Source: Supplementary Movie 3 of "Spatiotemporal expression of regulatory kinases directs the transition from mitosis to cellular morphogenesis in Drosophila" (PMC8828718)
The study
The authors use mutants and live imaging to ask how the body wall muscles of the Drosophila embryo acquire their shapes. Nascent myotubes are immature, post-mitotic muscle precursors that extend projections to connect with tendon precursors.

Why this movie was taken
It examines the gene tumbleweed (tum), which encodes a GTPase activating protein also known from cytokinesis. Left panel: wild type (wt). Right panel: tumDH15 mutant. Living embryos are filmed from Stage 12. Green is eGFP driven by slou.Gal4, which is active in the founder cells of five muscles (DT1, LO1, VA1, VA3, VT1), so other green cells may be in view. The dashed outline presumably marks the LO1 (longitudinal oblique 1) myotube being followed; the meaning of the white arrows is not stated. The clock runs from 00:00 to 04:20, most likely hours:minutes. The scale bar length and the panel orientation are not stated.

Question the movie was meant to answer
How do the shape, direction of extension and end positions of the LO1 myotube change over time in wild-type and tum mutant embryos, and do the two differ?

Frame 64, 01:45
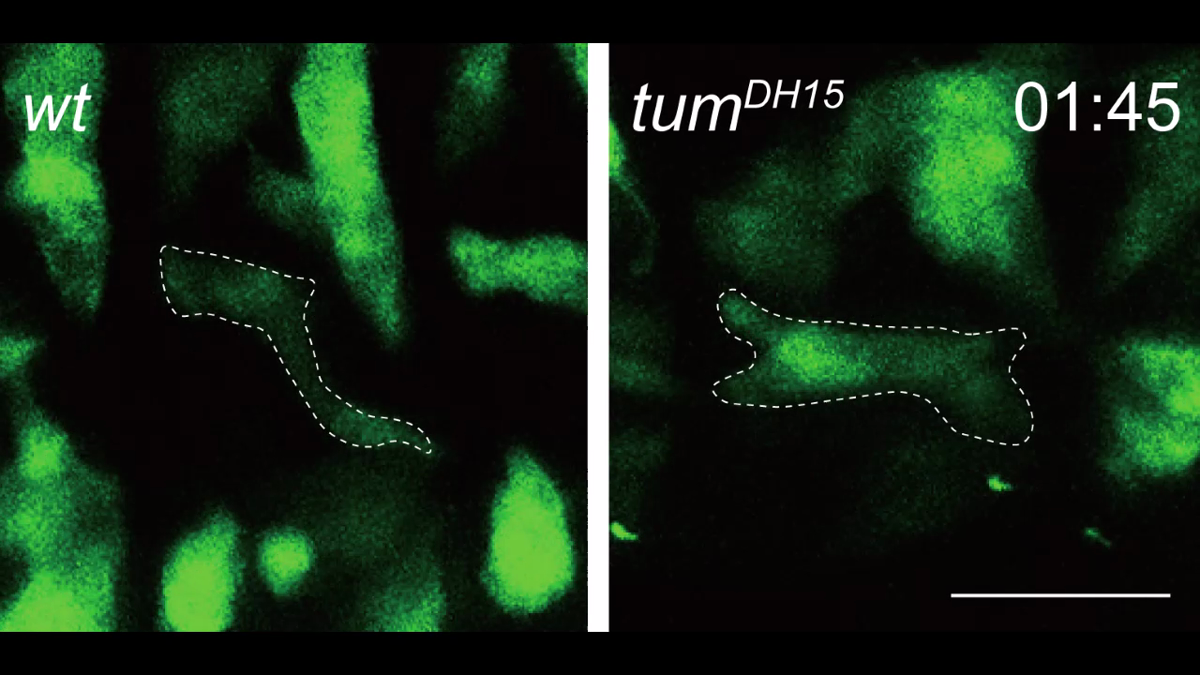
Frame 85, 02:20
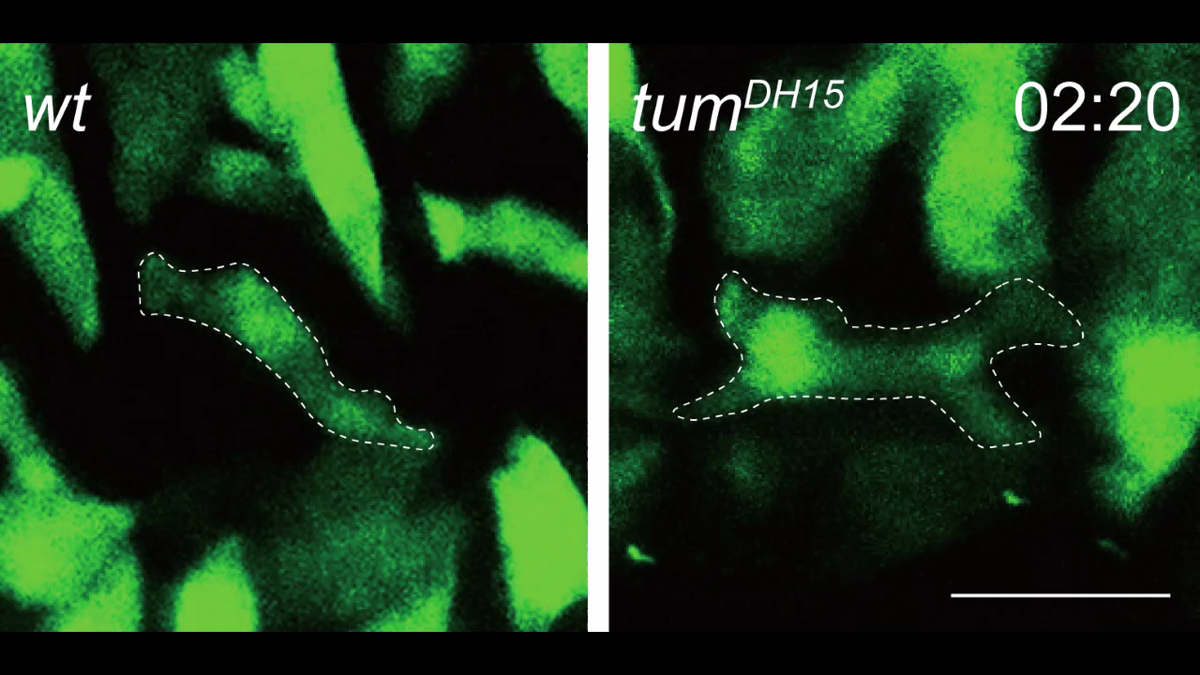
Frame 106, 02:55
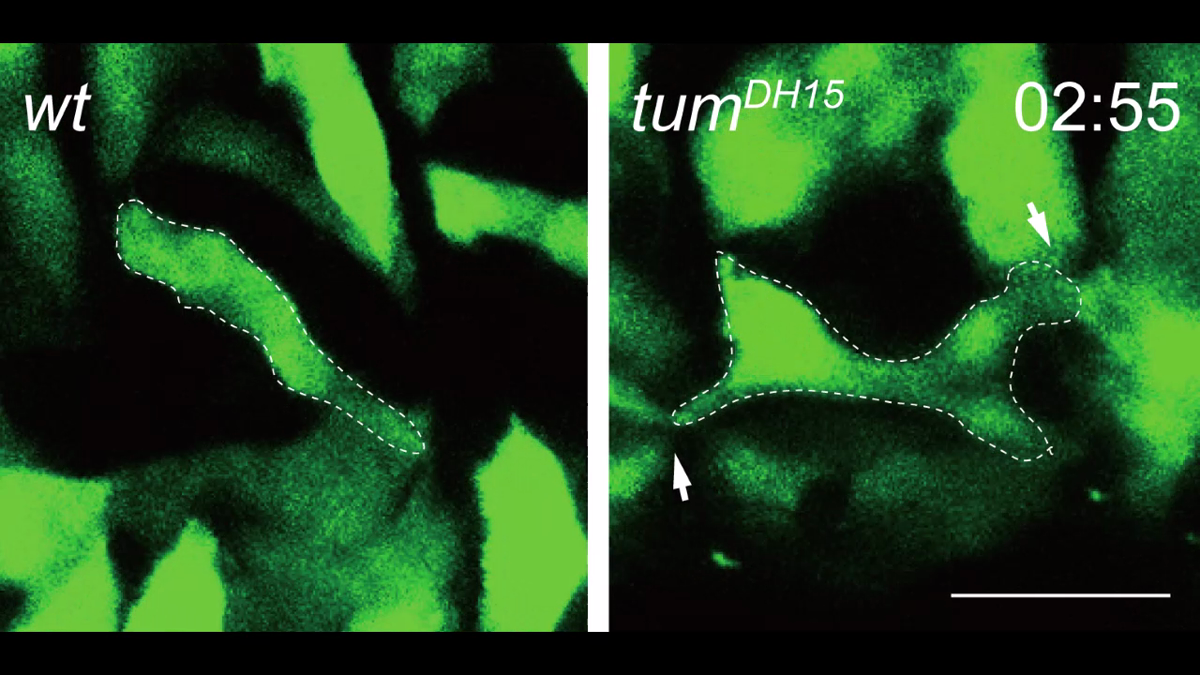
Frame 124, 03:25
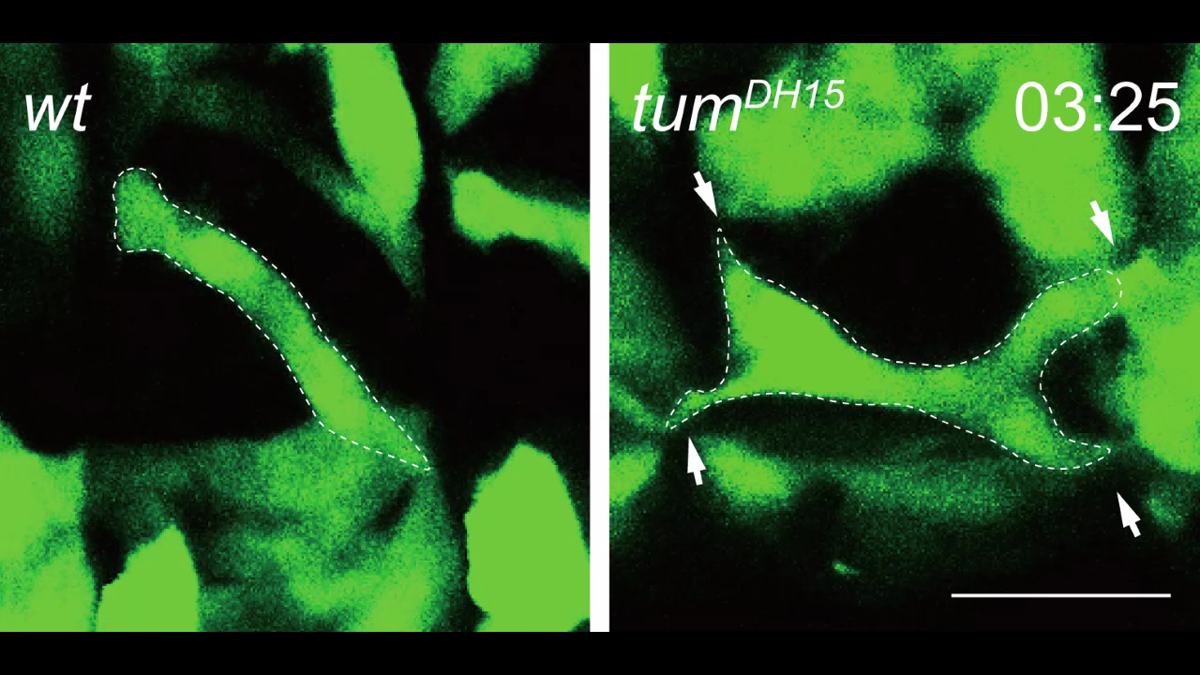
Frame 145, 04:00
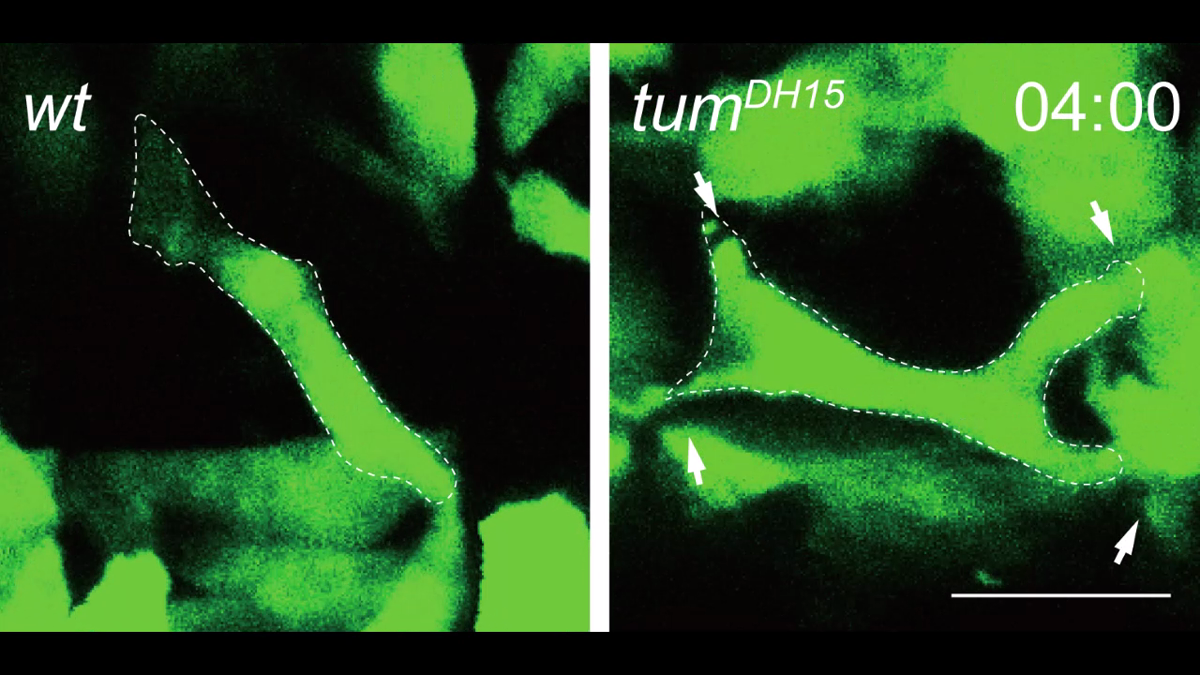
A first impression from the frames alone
The four-pronged mutant cell resembles two bipolar myotubes crossed in one cytoplasm. Seen: the prongs form two crossing diagonals. Both lengthen, and neither replaces the other up to 04:20. The cell also starts much larger than the wild-type LO1. Inference: rather than one leading edge splitting at random, a cell from a failed progenitor division could carry two founder identities or two sets of polarity and microtubule machinery, each with its own bipolar axis. Two overlapping cells would also give an X. This predicts exactly two axes, whereas unfocused protrusion predicts variable prong numbers.

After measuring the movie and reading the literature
Four-ended mutant muscle: forked ends, not crossed axes
In one filmed fly muscle precursor lacking the cell-division gene tum, four tips form, but the cell looks like a bar with two forked ends, one of whose arms disappears and returns, and nothing in the movie shows two muscles sharing one cytoplasm.

The tests that would decide this (founder nuclei, cell border, prong counts across tum segments, post-mitotic loss) cannot be run on this movie. What follows concerns one tum cell.

That cell does finish with four ends: four tips at 25 of 27 time points from 02:10. The wild-type LO1 has at most two at 11 of 11 sampled times. Are these two crossed bipolar muscles in one cytoplasm? The pixels give little support.

First, geometry. Crossed axes should meet at a crossing. Instead the cell is a bar forked at each end; an unforked shaft spans 39-78% of its length in 21 of 21 measured frames from 00:55. Both diagonals lengthen, but so do both uncrossed pairings of the tips. Any spreading four-ended cell would do this.

Second, persistence. The drawn outline has two tips at first, then three or four. The upper-right arm is thin at 01:50, absent for three time points, and back at 02:10 as a wide, dim lobe. It then brightens about sevenfold at one place in 20 minutes, as if coming into focus or gaining cytoplasm. A neighbour's dim tail lies next to it. A focus or tracing gap remains possible.

Third, starting size. The mutant outline is much larger, but its signal is almost three times brighter; wild type covers the same area when equally bright.

Fourth, a related mutant. One bsd1 LO1 in Movie 1 bears four or more processes beside one bright nucleus, by eye. This suggests that two founder nuclei are not required, though bsd1 is not tum and its founders can fuse. Single examples of fixed tum, polo1 and tum;pav LO1 muscles have two, T-like and three ends, as unfocused protrusion would predict.

Against my reading: two green foci lie apart at 00:50-01:05, as two nuclei might; one dominates later, and wild type also shows several. Tum works in cytokinesis, and tum and pav embryos elsewhere have enlarged nuclei. The founder-number control was made for polo1, not tum. A binucleate founder is therefore not excluded. Saturation from 02:30 hides any internal border.

The source reports wrong-site attachment, and its arrows point near the four ends; the two-axis reading is absent. Guerin and Kramer 2009 could not be opened. I judge the four ends part of the published phenotype, and the two-axis explanation unsupported; the cause is untested here. Counting nuclei in tum slou>nRFP founders before fusion would settle it.

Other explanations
1. Failed progenitor division giving a binucleate founder with two axes (first reader), about 0.10. For: tum is needed for cytokinesis; another tum allele and a pav allele show enlarged nuclei, with multinucleate cells reported for pav; large bright start; two early foci. Against: arm lost for 3 time points, no resolved crossing, both pairings grow, size confounded by brightness. PMC3789813 infers that maternal product covers most embryonic divisions. A binucleate founder that merely disturbs polarity, without two axes, is not excluded.

2. Merger or overlap with a second green cell or a fused myoblast, supplying at least the upper-right arm, about 0.20. For: dim reappearance, about sevenfold brightening in 20 min, neighbour's tail beside the site. Against: a review says Tum does not appear to regulate fusion between founder myotubes. Ordinary myoblast fusion is expected at this stage.

3. Outline or focus artefact, about 0.10 overall. It may explain the 01:55-02:05 gap, but not the four ends seen in raw green late on. Saturation (13-44% of inner pixels from 02:30 to 03:15) hides any internal border, so overlap cannot be tested late.

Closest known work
Nearest opened: PMC8828718 (source). Same movie, wrong-site attachment in tum. Nothing factual is left as new beyond tip-by-tip timing in one cell; the two-axis idea is absent but also unsupported here.
PMC11417883 (review, opened by passages): Tum/Pav reorganise microtubules in post-mitotic myotubes; founder myotubes can fuse without Bsd, but Tum does not appear to regulate this. No prong or nuclear count in the passages read.
PMC3789813 (opened by passages): a different tum allele and a pav allele have enlarged nuclei in nervous system and epidermis, consistent with cytokinesis failure. No muscle in those passages.
Guerin and Kramer 2009, Development (RacGAP50C and gamma-tubulin in myotube extension): NOT opened, seen only as a citation; probably the decisive earlier paper.
PMC3510051: abstract only, binucleate photoreceptors with axonal defects.

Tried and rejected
Three automatic outline extractions failed or caught other cells; the fourth was checked by eye. Counting nuclei from green foci was rejected because wild type gives similar multiple foci. Calibrating green foci against red nuclei in Movie 1 crashed and was not rerun, so the single bsd1 nucleus is by eye only. Panel magnification from repeated structures gave no clear period.

